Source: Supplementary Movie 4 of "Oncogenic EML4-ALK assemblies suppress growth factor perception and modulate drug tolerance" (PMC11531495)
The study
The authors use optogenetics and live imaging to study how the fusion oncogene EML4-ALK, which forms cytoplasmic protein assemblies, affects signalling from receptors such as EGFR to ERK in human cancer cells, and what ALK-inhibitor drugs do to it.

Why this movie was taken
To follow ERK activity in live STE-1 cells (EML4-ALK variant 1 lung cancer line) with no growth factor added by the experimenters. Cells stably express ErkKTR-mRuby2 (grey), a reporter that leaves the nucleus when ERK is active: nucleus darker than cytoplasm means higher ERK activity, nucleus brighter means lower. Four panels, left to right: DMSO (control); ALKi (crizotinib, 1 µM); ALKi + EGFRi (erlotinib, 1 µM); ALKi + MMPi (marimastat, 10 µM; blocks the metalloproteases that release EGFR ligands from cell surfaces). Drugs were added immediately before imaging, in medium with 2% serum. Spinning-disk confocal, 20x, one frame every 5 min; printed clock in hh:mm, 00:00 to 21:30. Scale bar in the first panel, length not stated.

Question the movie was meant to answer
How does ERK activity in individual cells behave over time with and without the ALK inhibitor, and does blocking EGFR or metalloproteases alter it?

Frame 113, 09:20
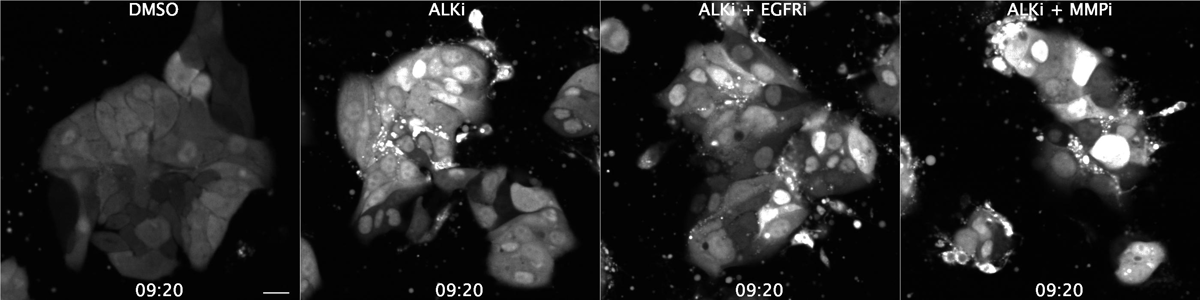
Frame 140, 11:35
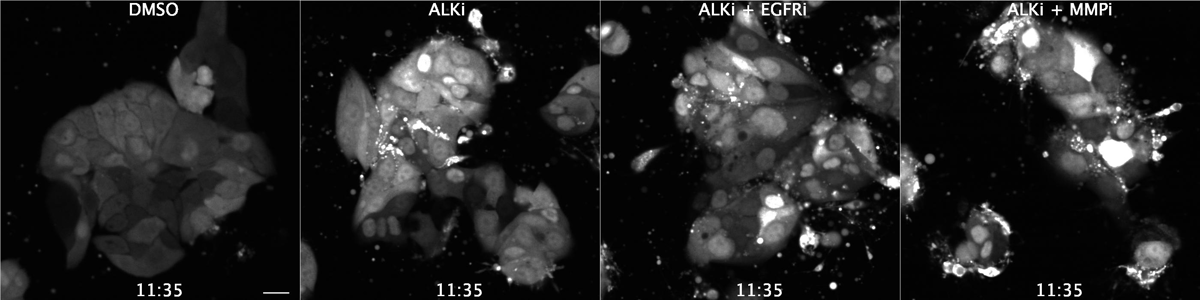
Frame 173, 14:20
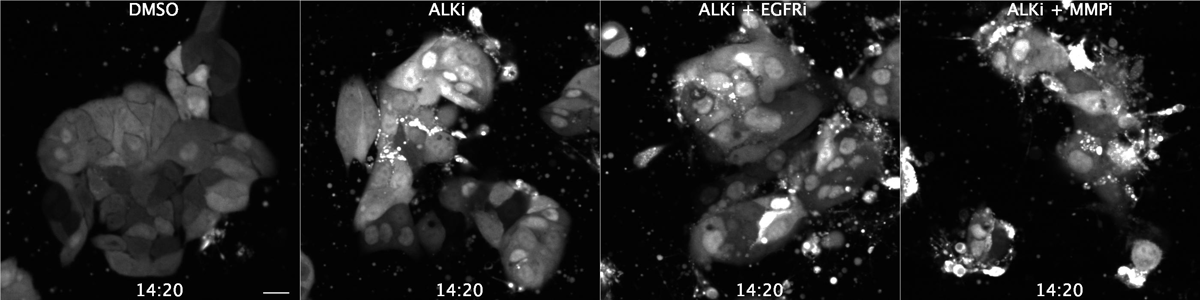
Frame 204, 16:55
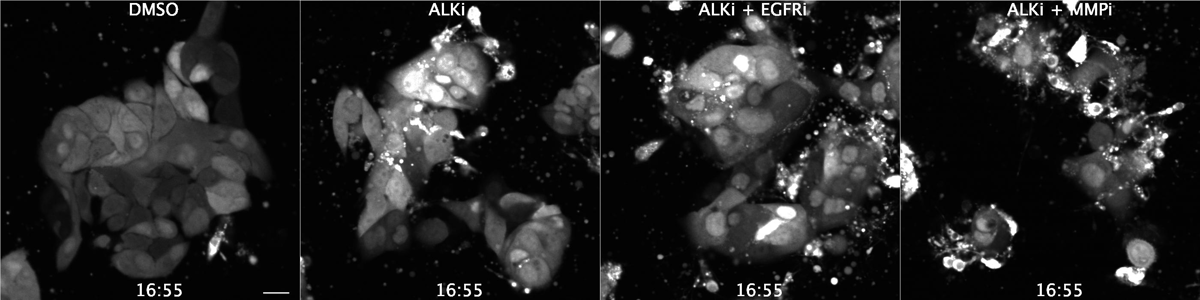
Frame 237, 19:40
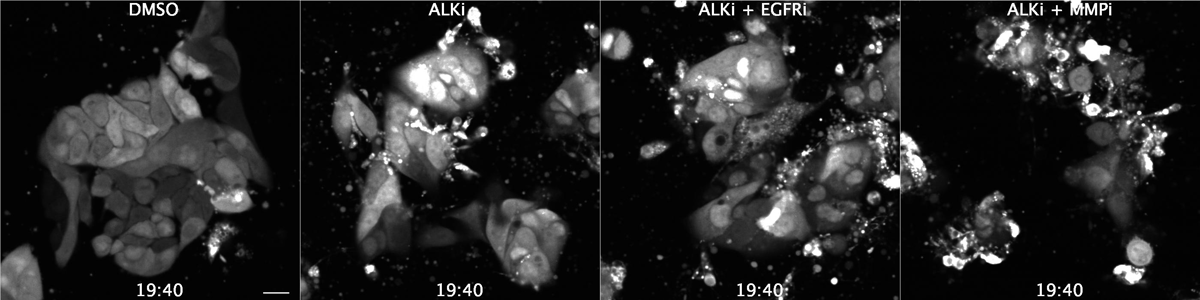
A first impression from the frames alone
Candidate recurrent ERK pulses under marimastat that the notes missed. Seen: the nucleus clearly outshines its cytoplasm at 13:30, cannot be told from it at 14:05, is bright again at 14:20 and 14:40, is lost again at 15:20 and faintly back at 15:55. A similar loss appears at 20:50, between a clear nucleus at 20:15 and partial return at 21:30. Neighbours tear or bleb around these times (13:00-13:25, 14:40-15:20). The 14:05 loss reverses within 15 minutes, much like the ALKi-alone pulses. Inference: metalloprotease block may leave residual neighbour signalling, so the 04:40 event would not be the only exception. Focus drift or the cell's own stress could also flatten the contrast.

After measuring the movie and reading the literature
Some ERK pulses survive marimastat, as already reported
One large lung-cancer cell treated with an ALK blocker plus a metalloprotease blocker twice loses its ERK reporter from the nucleus within 5-10 minutes and regains it over 20-55 minutes, which probably shows two of the leftover ERK pulses that the paper itself counts under this drug pair.

First, what could not be tested. This field has no nuclear marker or z-stack, the display clips the nucleus at 255, and this cell was not challenged with an EGFR or ERK-pathway blocker. That ERK caused the changes below is therefore inferred. So is any role for neighbours.

What is seen concerns 1 cell in 1 field. The large cell at the upper left of the island loses nuclear contrast clearly twice and weakly once. Its nucleus falls from 255 or more at 13:50 to 135 at 14:00 and is back to 227 by 14:20. It falls again from 255 at 15:10 to 83 at 15:15 and returns to 209 by 16:10. A path-free measure agrees: nucleus over cell 2.52 to 1.19, then 2.08 to 1.15. The third loss, at 20:50, lies under blur and debris.

Debris and panel sharpness do not step. At the first event 0 of 3 other nuclei dim. At the second all 3 dim by 6-21%, less than the target but not nothing. Two of my first control points were off target and have been replaced. I also withdraw the claim that the second event overshoots below the cytoplasm, because the nucleus moved and its site at 15:15 is uncertain. Brief nuclear rupture therefore remains a live rival, at about 10%.

For an ERK pulse speak the matching kinetics of an ALK-inhibitor-only nucleus, 152 to 59 in one frame and recovery in half an hour. In Movie S5, 9 of 12 hand-checked events lose and regain the reporter while H2B stays sharp, 1 more does so with a shape change, and 2 are false. I put ERK pulses at about 0.8.

Neighbours retract or fragment in the hour before each event, but the island is dying almost continuously and the cell itself is tearing free. Ligand, juxtacrine contact, retraction and background cannot be told apart. Background matters: Fig. 6G shows about 15% of DMSO cells and 12% of EGFR-blocked cells pulsing.

The finding is not new. The nearest paper is the source itself, which states that marimastat reduces pulses less than erlotinib and cites this movie. It labels the condition 'low pulses', shows cells with several pulses among 182, shows about 36% of cells pulsing, and arrows one. Fig. 7E counts them again by fate. Only the Supplementary Fig. 11A image could not be opened; its legend was read. What is left as new is two pulse times in one cell. Adding erlotinib to marimastat would separate ligand-driven from EGFR-independent pulses.

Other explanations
1. Focus shift or overlap: about 3% for event 1, 7% for event 2, 30% for event 3. Against: debris and panel sharpness do not step. For event 2: 3 of 3 other nuclei dim by 6-21%, and the nucleus changes position and shape.
2. Transient nuclear-envelope rupture: about 10%. For: the nucleus is squeezed at 15:05-15:10; event 1 stops at equality, and a secure overshoot in event 2 could not be shown. Against: same speed and recovery as ALKi-only pulses. No test separates them here.
3. Real ERK activity set off by the cell's own retraction, or EGFR-independent background: about 25%, a sub-case of the best explanation. For: the cell tears free from 14:15; Fig. 6G background in DMSO and EGFRi. Against: event 1 begins before the cell detaches at 14:15.
4. Pre-division KTR exit, excluded by the paper's Methods: about 2%. No division seen to 21:30.

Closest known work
PMC11531495 (source, opened): nearest; same movie, drugs and phenomenon, counted in 182 ALKi/MMPi cells. What is left as new is only the two pulse times of one unnamed cell.
PMC11308913 (opened by keyword): MCF10A ERK waves around apoptotic cells through MMP and EGFR; same logic, no ALK inhibitor.
PMC8548211 (opened by keyword): MDCK ERK waves are only incompletely suppressed when EGFR ligands are deleted, and EGF, not cleaved by ADAM17, restores them; similar incomplete dependence, other setting.
PMC2651861 (abstract only): model of juxtacrine EGFR-MAPK signalling.

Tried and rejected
Automatic dip detector over all panels: 15, 96, 141, 132 calls for DMSO, ALKi, ALKi+EGFRi, ALKi+MMPi. Taken at face value this goes against EGFR dependence; the calls were not checked by hand, moving debris is the likely cause, and no panel comparison is drawn.
First control points in checks (lower nucleus, rounded cell) were off target and are withdrawn; replaced in a check.
The claim that event 2 overshoots below the cytoplasm, used earlier against nuclear rupture, is withdrawn: nuclear position at 15:15 is uncertain.
Movie S5 automatic calls (84 in 166 tracks) include false ones: 2 of 12 checked. The C/N hump at 17:00-18:30 was not scored: dim cell, loose path. The nuclear-rupture literature search found no paper tying it to ERK-KTR.

